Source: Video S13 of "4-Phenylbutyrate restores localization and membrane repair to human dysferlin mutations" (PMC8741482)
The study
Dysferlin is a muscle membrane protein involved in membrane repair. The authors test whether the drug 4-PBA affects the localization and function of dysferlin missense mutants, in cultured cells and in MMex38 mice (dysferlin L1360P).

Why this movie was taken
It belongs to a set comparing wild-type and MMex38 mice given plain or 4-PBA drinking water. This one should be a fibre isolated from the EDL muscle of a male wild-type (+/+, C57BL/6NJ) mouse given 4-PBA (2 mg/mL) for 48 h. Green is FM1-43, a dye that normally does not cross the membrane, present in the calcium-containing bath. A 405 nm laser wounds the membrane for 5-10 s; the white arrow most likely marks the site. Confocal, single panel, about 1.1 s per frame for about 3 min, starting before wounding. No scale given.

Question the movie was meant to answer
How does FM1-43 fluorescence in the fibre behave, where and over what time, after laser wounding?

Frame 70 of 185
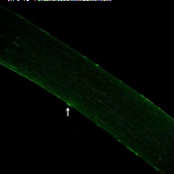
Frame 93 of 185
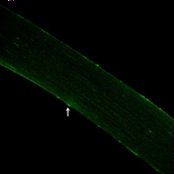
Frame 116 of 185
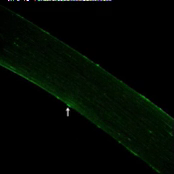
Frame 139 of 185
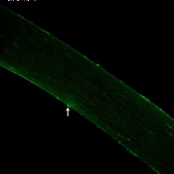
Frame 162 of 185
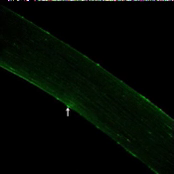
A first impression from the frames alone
Two FM1-43 compartments with different kinetics at one wound: the surface spot plateaus while the inner patch keeps filling. Frames: the compact spot gains little after about frame 70. The patch beneath it keeps strengthening, and by the end it reaches about a third of the way across the fibre (my earlier estimate). Known: a fully sealed lesion should stop gaining dye from the bath, and FM1-43 binds exposed internal and surface membranes. Inference: either a small leak persists through a nearly closed lesion in a supposedly wild-type, treated fibre, or dye already inside is moving into deeper membranes. A single F/F0 region over the wound would merge these processes and could hide the difference.

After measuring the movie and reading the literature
Wound edge nearly levels off; inside keeps brightening
In one laser-wounded normal muscle fibre, the brightest surface point nearly stopped gaining dye after about a minute while a dim haze just inside kept brightening, but the film cannot tell a slow leak from inward spread of dye, and the authors already plot such a late inner rise.

No test here can separate a leak from inward spread; that needs washout, a late second dye or a z-stack. What follows is one fibre.

The observation holds in outline. The laser leaves a dark pit inside the margin between frames 5 and 6. A bright surface point forms, and its eight brightest pixels climb until about frame 55, then gain little, 97 to 108, until about frame 172. Just inside, signal goes from 31 to 46 while unwounded margins move from 27 to 29. The haze finally reaches 12-16 pixels into a fibre about 50 wide.

The contrast is softer than reported. With 25 or 40 pixels the spot still has a quarter of its rise to come after frames 71-80. Following the edge, the share of the rise completed falls with depth: 0.93 at the spot, about 0.65 at 3-7 pixels, 0.33 at 9-11, as spread from one edge source would give. In fixed coordinates the order is not clean.

Is dye still entering? The spot never fades while the haze grows, and every version of the in-plane total is higher at frames 156-165 than at 71-80. But referenced to the left margin it is nearly flat from 96 to 139, an unwounded edge spot also brightens, and linear and square-root growth fit equally. Slow entry is my leading reading, at 0.45, no more.

Companion movies: late inner gain in 3 of 3 testable; clearly later inside than at the surface in 2 of 3, one with a clipped surface; a trustworthy spot plateau in 0 of 3. In mmc10, by file order a wild-type explant, the edge brightens without inner gain, though its interior sits near the black floor.

The paper prints this fibre in Figure 4F, and in 4G the wild-type 4-PBA mean of 5 fibres is still rising at frame 180. Figure S8B shows a slow climb in wild-type-dysferlin myotubes too. The plotted region is intracellular and expressed as F-F0, so the worry about a merged F/F0 region does not fit; what is missing is only a spot curve. Elsewhere a plateau is the accepted sign of repair and a weak continuous rise is already named undetermined.

Verdict: a modest spatial lag at one wound, its cause untested, and a late inner rise that the authors already plot.

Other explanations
1. Redistribution or brightening of dye that entered before sealing (about 0.3). For: graded delay; near-flat left-referenced total from 96 to 139; wound probably extends out of plane; dye brightens on binding. Against: all versions of the total are higher by 156-165 and the visible spot does not fade, so an unseen reservoir is needed.
2. Fibre bending, focus change or re-encoding as main cause of the late gain (about 0.2; certain contributor after frame 172). For: the edge shifts several pixels; unwounded edge spot brightens and steps sit at 70/71 and 140/141; total depends on which margin is the reference. Against: rise is centred on the wound.
3. Bleach-pit recovery or dye-labelled vesicle traffic (about 0.05). Pit recovery explains the early phase only: the patch regains its pre-wound 26.5 by about frames 21-45 and later reaches 49. No direct evidence on traffic.
Two independent compartments are not required: the flat spot depends on how few pixels are taken.

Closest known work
PMC8741482 (opened, passages, Figure 4, S8): the late intracellular rise is plotted; no spot curve.
Nearest outside paper: PMC7409186 (opened, passages): FM1-43 after laser wounding in human myotubes; repaired cells plateau at about 80 s with signal confined near the wound, and a weak but continuous rise is classed 'undetermined'. Same ambiguity; differs in cell type, annexin-A6 knock-down and whole-cell integration.
PMC7432481 (opened, passages): plateau means repair, unabated rise means failure; dye brightens on internal membranes; no spatial split.
PMC4992861 (opened, passages): mouse FDB fibres, dye diffuses into the cytosol; no spatial split.
PMC9847081 (opened, passages): FM4-64 in mouse FDB, 60 s only.
PMC9431694, PMC13464014 (opened, passages): FM 4-64 uptake or area after laser wounds; no split in passages read.
Left as new: only the depth-resolved lag at one wound, in one fibre.

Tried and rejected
Fixed-depth spot region: late fall came from the arrow mask; replaced. Key-frame compression as cause of the plateau: steps are small and the spot had flattened by about frame 55. Clipping: absent here, real in mmc15 (26% of surface window). Linear versus square-root growth: cannot discriminate, R2 0.96 and 0.97. My earlier claim that the in-plane total climbs steadily: weakened, since it depends on the reference margin. My earlier claim of surface-first order in 3 of 3 movies: narrowed to 2 of 3, one of them clipped. First mmc10 tracking locked onto another spot; redone with fixed windows.

